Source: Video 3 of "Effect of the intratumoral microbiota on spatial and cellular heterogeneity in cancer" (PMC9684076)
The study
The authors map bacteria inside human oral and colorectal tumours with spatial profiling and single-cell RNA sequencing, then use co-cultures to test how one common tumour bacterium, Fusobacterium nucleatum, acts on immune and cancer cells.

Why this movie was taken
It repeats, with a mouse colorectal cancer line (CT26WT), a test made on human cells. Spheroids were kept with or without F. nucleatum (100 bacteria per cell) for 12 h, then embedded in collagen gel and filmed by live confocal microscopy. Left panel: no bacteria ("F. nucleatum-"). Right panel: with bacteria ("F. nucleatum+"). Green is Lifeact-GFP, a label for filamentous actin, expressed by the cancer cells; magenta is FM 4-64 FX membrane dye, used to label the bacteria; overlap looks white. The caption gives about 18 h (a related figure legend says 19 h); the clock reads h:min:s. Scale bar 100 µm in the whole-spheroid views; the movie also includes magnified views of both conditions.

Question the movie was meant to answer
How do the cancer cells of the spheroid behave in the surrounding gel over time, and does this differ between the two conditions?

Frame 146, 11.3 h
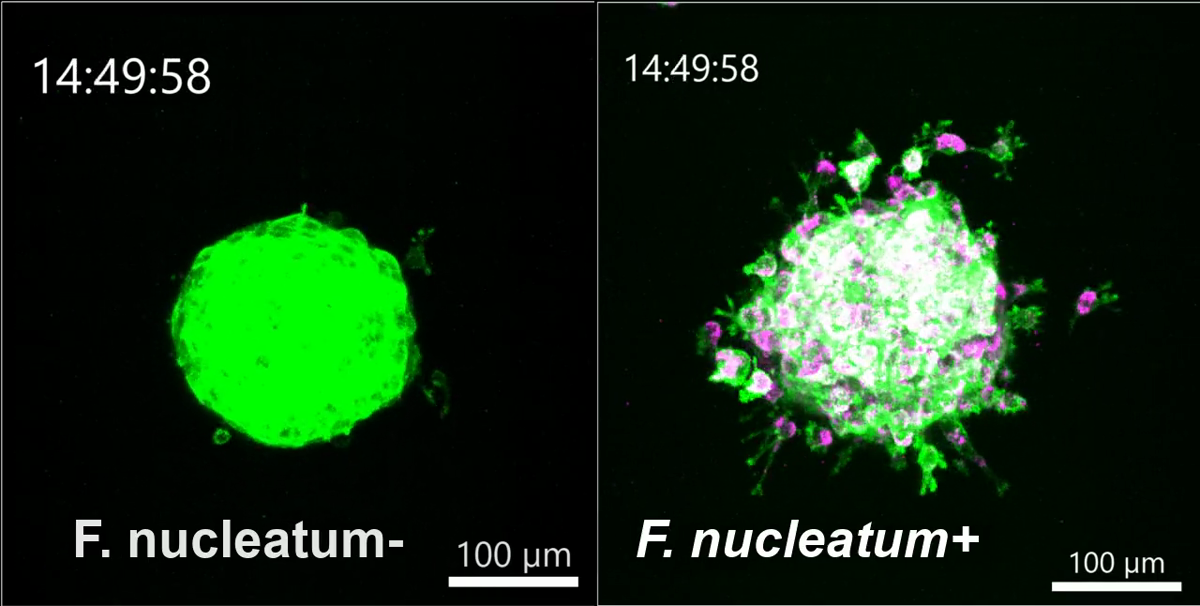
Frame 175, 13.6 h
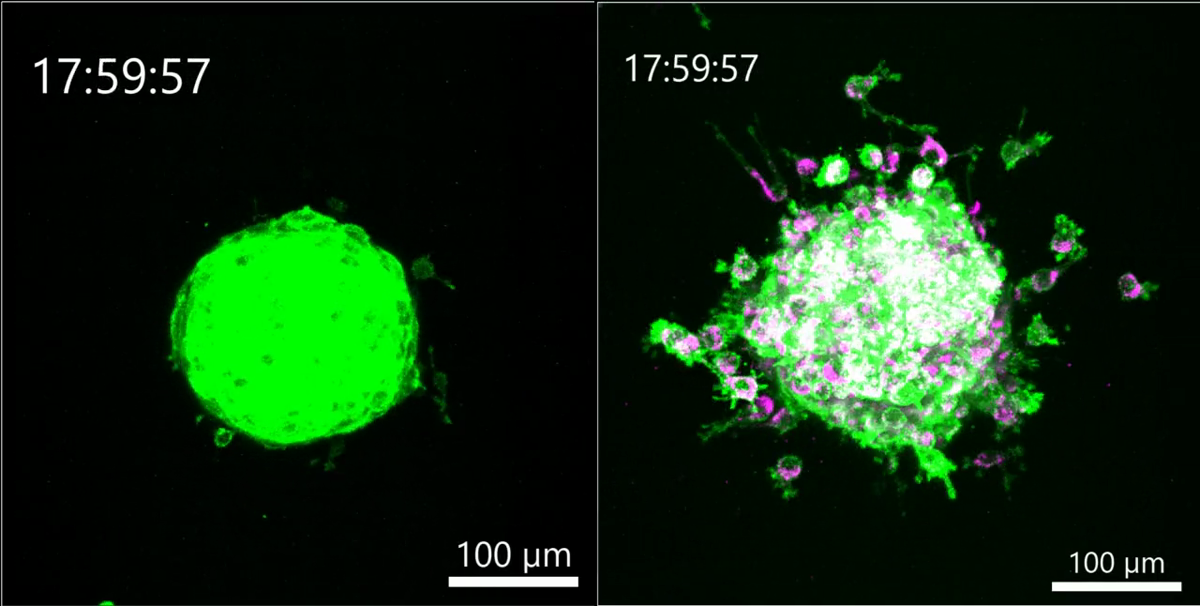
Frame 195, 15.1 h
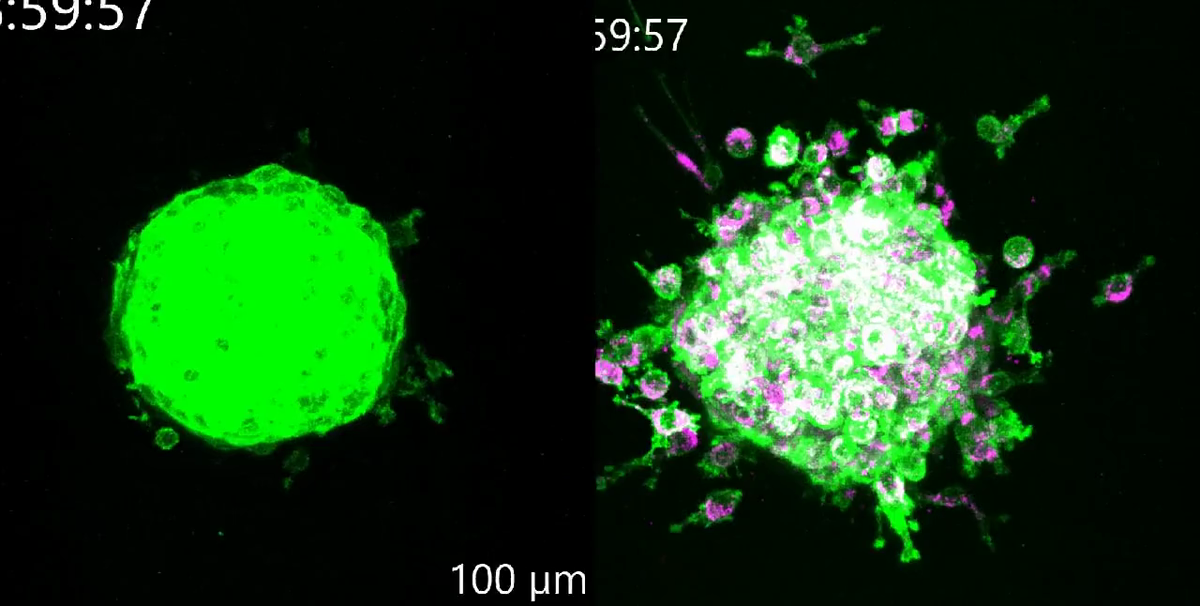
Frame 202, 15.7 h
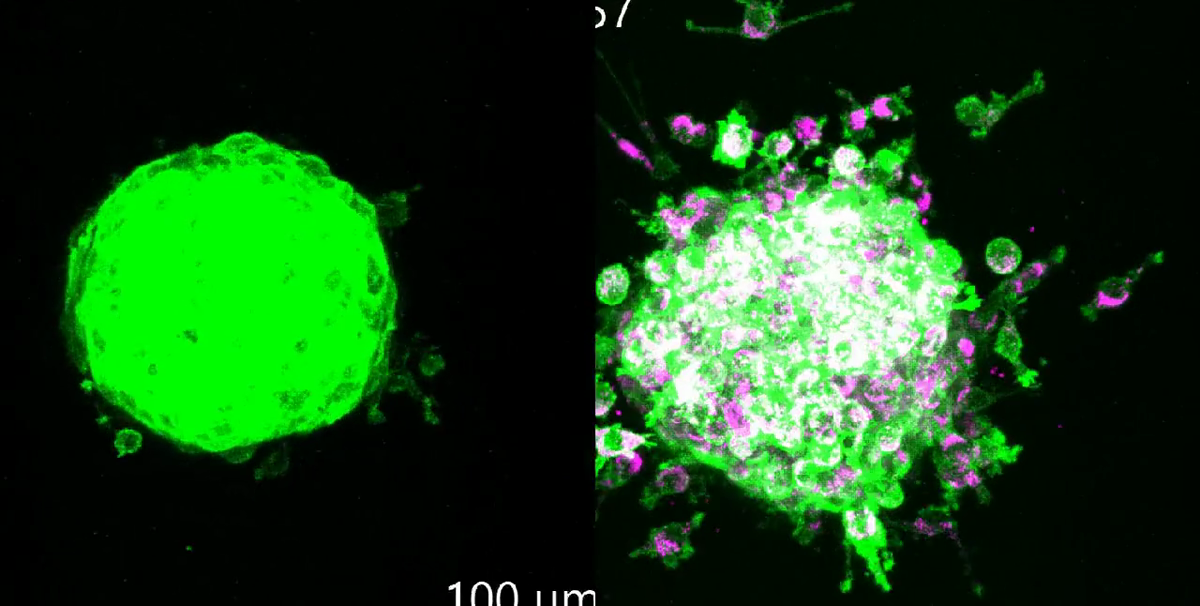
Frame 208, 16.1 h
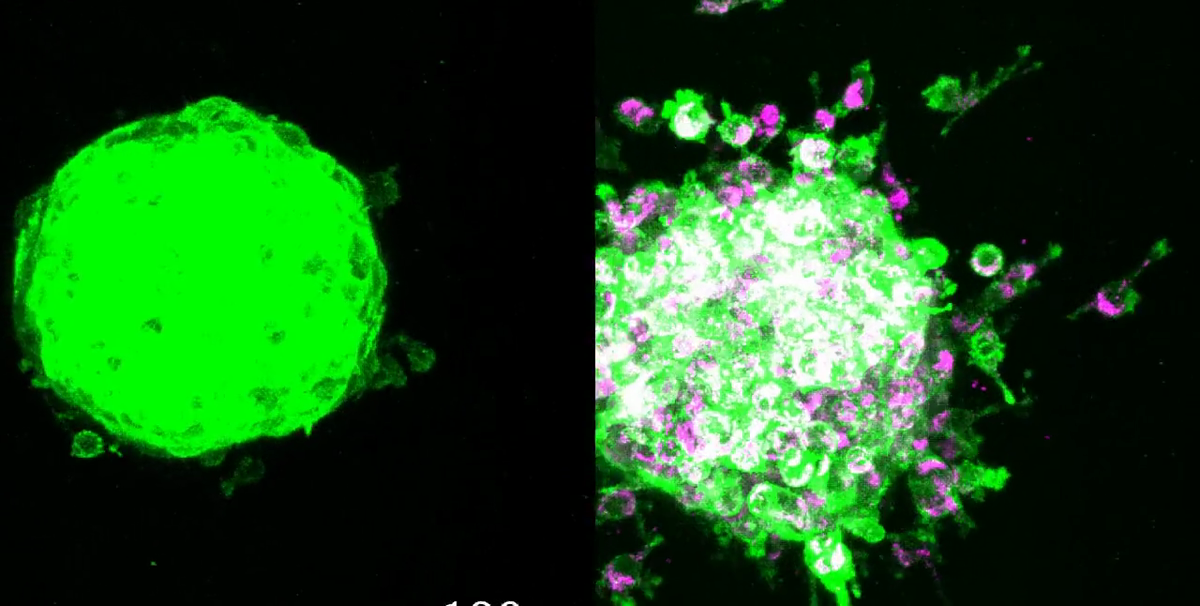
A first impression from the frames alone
Long, straight, nearly paired threads run from the exposed spheroid toward something at or beyond the field edge. Seen: from roughly 14 h on the clock, and clearly at 17:30-18:50, very thin straight Lifeact-positive lines extend far beyond the other processes (order of 80 µm). A slender FM 4-64-rich body lies near their base, and faint Lifeact-positive material appears intermittently at the field edge in about the same direction. The notes describe branched or single processes, not this bundle. Established: two contractile cell masses can align collagen between them, and cells migrate along aligned fibres. Inference: the threads could be guided processes on a tensioned collagen tract toward a neighbouring cell or spheroid, membrane-nanotube-like bridges, or retraction fibres left by a cell that has passed. A nearby mass could bias escape direction in this panel only.

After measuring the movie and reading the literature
Edge cell sends long thin arms into gel
Near the end of the movie three long thin arms grow out of one spot at the edge of a bacteria-treated tumour clump; they look like ordinary searching arms of cancer cells in gel, although one of the three lines up late on with an arm coming in from a cell outside the picture.

What this file cannot test comes first: collagen was not imaged, depth is projected away, and the field edge cuts off the outside cell. Whole-cell movement along the threads was looked for and not seen in either of two fans.

Cancer cells in gel often probe with long arms, and the flagged threads fit that. They are real, straight and persistent. There are three, not a pair, 65-78 µm from tip to base. They are long but not exceptional: a lower-left cell in the same panel makes straight processes reaching about 61 µm into empty field, and an upper cell carries a tail of about 65 µm.

Two of the three threads could be tracked, and both grew outward, at 22 and 28 µm/h. That argues against fibres left behind by a departing cell. All three tips stay free, which argues against a bridge. FM 4-64-rich material moves out along one of the three, at 31 µm/h; on the middle one it stays near the base, and the small green ring there does not leave. In the lower-left fan the cell body stays put for hours while its arms extend, retract and re-form. I therefore claim protrusions, not completed migration.

The first reader was right that something lies outside the field. Cell material appears at the top edge from 13:40, fades, and returns at 17:00 as a process growing inward. From 18:10 to 18:50 its tip and the middle thread's tip approach, from 69 to about 30 µm, almost on one line (118.0° and 117.5°, 6 µm apart). A crude radial-chance model gives such a match 1.5-5% of the time, which counts against pure chance. But the criteria were set afterwards, it is one pair, the last tips are partly under the clock, and two of three threads do not point that way. The longest misses by 33 µm and kept growing while almost nothing showed at the edge. I put guided convergence near 0.13-0.15 and ordinary protrusions near 0.8.

The paper reports escape, speed and displacement; the passages read do not describe these arms, though Extended Data Fig. 9d shows the slender magenta body unmarked. PMC10605924 describes protrusions of 30-100 µm, dynamic at 21-25 µm/h, in similar collagen. Neither other movie shows such a fan (0 of 2, one not testable), and the control panel's few cells allow no claim about bacteria.

What is new is the setting and one late converging pair. Collagen reflection imaging of a wider field would decide it.

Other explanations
(a) Guidance on a tensioned collagen tract toward an outside cell: ~0.15. For: the outside cell is real; 1 of 3 threads is collinear within 1° and 6 µm; gap shrinks; a radial null in which any of three threads matches within 3° and 8 µm gives 4.8%, 2.7%, 1.5% for angular spreads of 10, 20, 30°. Against: the criteria were set after seeing the pair; one event; projection; 2 of 3 threads are not on the axis (left misses by 33 µm, right differs by ~13°); the left thread grew at 19 µm/h while almost nothing showed at the edge; collagen was not imaged.
(b) Nanotube-like bridge: ~0.02. Free tips in 3 of 3, no contact with the edge process.
(c) Retraction fibres: ~0.02. Both tracked tips move outward; no earlier cell was seen to pass along these lines.
(d) Streak or compression artefact: <0.01.
(e) An outside mass biasing escape in this panel: unlikely; cells leave on every side by eye, not statistically tested.

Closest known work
Nearest: PMC10605924 (opened, passages). Cancer spheroids in 3-4 mg/ml collagen send out slender protrusions 2-4 µm wide, 30-100 µm long, dynamic at 21-25 µm/h, pulling collagen inward while cells translocate outward. Same: length, speed, extension and retraction, collagen density. Differs: breast and oral human lines, basement-membrane shell, no bacteria; cell exit along the arms shown there, not here. Left as new: only the setting (mouse CT26 with F. nucleatum) and one late converging pair.
PMC4773852 (opened, passages): tumour spheroids orient collagen radially up to five radii; a possible mechanism for radial arms, no threads or cell pairs measured in the passages read.
PMC11053316 (opened, passages): colorectal spheroid protrusions in collagen controlled by APC, formins and Arp2/3; no bacteria.
PMC3972096 (opened, passages): breast epithelial cells align fibres around protrusions and neighbours tend to join; closest to the converging reading; differs in cell type and 5-day scale.
PMC8242362, PMC8887745, PMC10711657: abstracts only, not opened.

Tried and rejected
Streaks or repeated frames. Retraction fibre: both tracked tips move outward. A unique bundle: a second fan exists. All threads aimed at the edge object: 2 of 3 are not. My own earlier wording that the cell follows the arm: cut back, since the cell body did not follow in either fan. The first automatic trace of the right-hand threads was spoiled by the clock and replaced for the middle thread with a shorter line. An early misread incoming tip (735,52) in a check was corrected to (715,50) in checks. Counts of threads in control against treated were not attempted: background differs (green 8.3 against 1.2-1.7) and few control cells escape.

